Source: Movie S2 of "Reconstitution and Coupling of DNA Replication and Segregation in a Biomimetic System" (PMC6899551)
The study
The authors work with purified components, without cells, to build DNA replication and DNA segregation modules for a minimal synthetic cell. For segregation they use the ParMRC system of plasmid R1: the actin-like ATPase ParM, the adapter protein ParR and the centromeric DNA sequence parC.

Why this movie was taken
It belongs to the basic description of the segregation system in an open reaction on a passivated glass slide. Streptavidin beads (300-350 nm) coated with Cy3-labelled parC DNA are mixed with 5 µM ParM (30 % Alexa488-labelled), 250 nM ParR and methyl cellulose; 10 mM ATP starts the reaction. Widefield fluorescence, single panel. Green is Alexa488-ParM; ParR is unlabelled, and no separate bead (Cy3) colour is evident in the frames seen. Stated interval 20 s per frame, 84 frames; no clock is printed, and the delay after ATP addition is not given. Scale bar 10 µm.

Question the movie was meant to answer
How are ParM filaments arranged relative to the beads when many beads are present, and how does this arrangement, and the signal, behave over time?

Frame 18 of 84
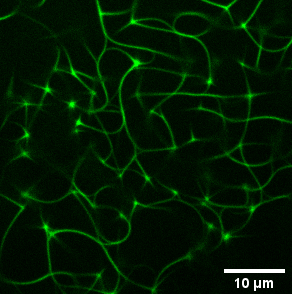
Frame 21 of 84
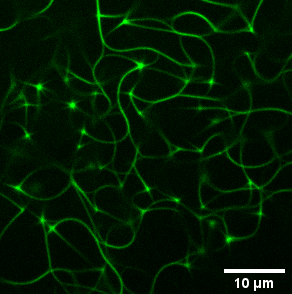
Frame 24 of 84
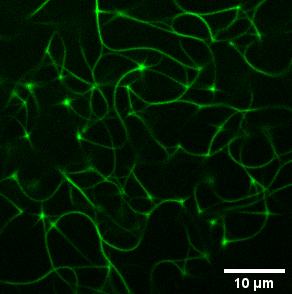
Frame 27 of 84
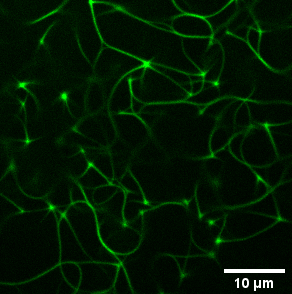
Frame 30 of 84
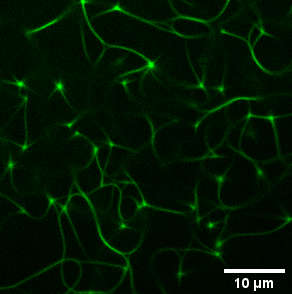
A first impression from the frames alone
The mesh may expand as a whole, like an extensile gel, opening a hole at its centre. The notes treat spreading link by link and explain the central thinning by depth changes, filament loss and bleaching. Two foci that can be followed almost continuously, and are mostly not directly linked, move steadily in opposite directions. Read roughly off the panels, their spacing goes from about 12 µm (frame 17) to 21 µm (frame 47) and 27 µm (frame 69), near 14 nm/s. Other outer foci also leave outward: the upper-left and lower-left foci move left and the focus at the base of the thick U moves down. Uniform drift cannot make foci diverge. Inference: insertion in many links adds up to expansion of the whole network, which would dilute bundles and carry ParM and beads out of the field. Part of the signal loss after frame 25 would then be export, separate from bleaching or collapse. The links that stay straight while others bow could be ones stretched by this expansion.

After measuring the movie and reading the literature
Linked beads separate, and the field spreads weakly
In one movie of a purified plasmid-segregation system, beads joined by a ParM filament tend to move apart while unjoined neighbours do not, and the bead field as a whole also spreads weakly for a reason that the movie cannot settle.

ParM filaments lengthen and push apart the DNA-coated beads at their ends. The first reader proposed that many such pushes make the whole mesh swell, open a central hole and carry material out of view. No field lacking ParM or containing passive beads is available, and the movie is the only open-field bead mesh, so the cause of any swelling cannot be tested directly.

The named pair does separate, from 11.6 µm at frame 13 to 29.1 µm at frame 75, at 15.4 nm/s, but it is in the fastest 17% of 401 long-lived pairs. All foci together show a weak spread: divergence 0.37 nm/s/µm (CI 0.17-0.55), surviving reversal, synthetic-strain and leave-out tests. It explains 6% of velocity variance and acts mainly left-right; foci at the top do not move up.

The clearest result concerns links. Of directly linked pairs under 12 µm, 69 of 97 separate (mean 8.7 nm/s); of pairs with a gap in the visible path, 107 of 221 do (mean -1.3). The distance-matched difference is 10.9 nm/s (focus-level CI 4.6-17.1) and holds at three thresholds. Flow would not distinguish them. This agrees with spindle pushing, which the paper already shows for one pair (Fig 2F); insertion itself is not observed here.

One test went against my first account. Foci with no visible direct link diverge as much as linked ones (0.44 against 0.32, overlapping CIs). So the net spread cannot be assigned to visible links. Hidden links, a weak gel-like expansion or slow flow remain possible. Against the last two, close unlinked pairs do not separate, and velocities beyond 5 µm are uncorrelated.

The hole is not evidence for expansion. Central filament area falls by about 60% in two minutes, when the measured spread would give about 5%, and similar drops occur in 53 of 140 patches across the field. Bundles there blur and dim. Focus number falls from 49 to 35, compatible with dilution, but filament area falls about threefold, which is more than dilution gives.

The paper describes this movie in one sentence and prints a similar still (Fig S4). It reports pushing by spindles and dispersal by nanoparticle meshworks (Fig 6C), but not these rates. Movie S6's meshwork spreads and stops; S5 is inconclusive.

Verdict: outward motion is real but weak; whole-gel expansion, the hole and export are not established.

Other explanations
WHOLE-NETWORK EXTENSILE GEL, about 20%. For: separation rate rises with distance (2.7 nm/s at 8-12 µm, 6.9 at 35-60 µm); unlinked foci share the divergence. Against: R2 0.06; velocity correlation about 0 beyond 5 µm (0.29 below 3 µm, 22 pairs); gap pairs under 12 µm do not separate (107 of 221 do), where a uniform expansion predicts about +1.5 nm/s at 8 µm; hardly any spread in y.
PASSIVE FLOW OR SPREADING as main source of the net divergence, about 30%. For: one main axis; linked and unlinked foci share it; large early drift, up to about 3.5 px/frame; no passive control. Against: slides sealed with nail polish; flow cannot make linked pairs differ from gap pairs; the same gap-pair shortfall.
TRACKING OR SAMPLING ARTEFACT, about 5% for the link effect, 10% for the divergence. Against: reversal, synthetic strain, permutation, link-radius and threshold tests.
DEFOCUS, BLEACHING OR DISASSEMBLY: likely for much of the hole and fading; cannot by itself move tracked foci apart.

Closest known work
NEAREST: PMC6899551 (source, opened). Same: a ParM spindle pushes its two beads apart, and a nanoparticle meshwork disperses particles. Differs: no comparison of linked and unlinked beads and no divergence in the many-bead mesh. Left as new: those numbers from one movie.
PMC11164925 (opened, matched passages): beads separated by one ParM filament to 7.4 µm at 172 s; no network.
PMC9958361 (opened, matched passages): motor-driven extensile bundles and a gliding mesh of microtubules; not driven by polymerisation.
PMC7846802 (abstract only): myosin-driven extensile actin clusters.
Garner et al. 2007 bead assay: the id tried, PMC2851738, is not in the open collection; an unread lead.

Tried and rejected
Uniform drift as the cause: fitted out. Bias from the chosen pair: removed, divergence stays. Link selection by starting state: end selection agrees overall. Net spread as the sum of visible links: not supported, unlinked foci diverge equally. Hole as a product of steady expansion: about tenfold too fast. Hole as a special central event: similar drops in 53 of 140 patches. Loss mainly by export: filament area falls too far. S5 as negative control: inconclusive. An earlier cruder link test gave gap pairs 0.8±0.8 nm/s and 'via' 5.6±1.4; later runs excluded steps differently and gave -1.3 and 3.7. Not tested: that straight links are stretched by expansion.

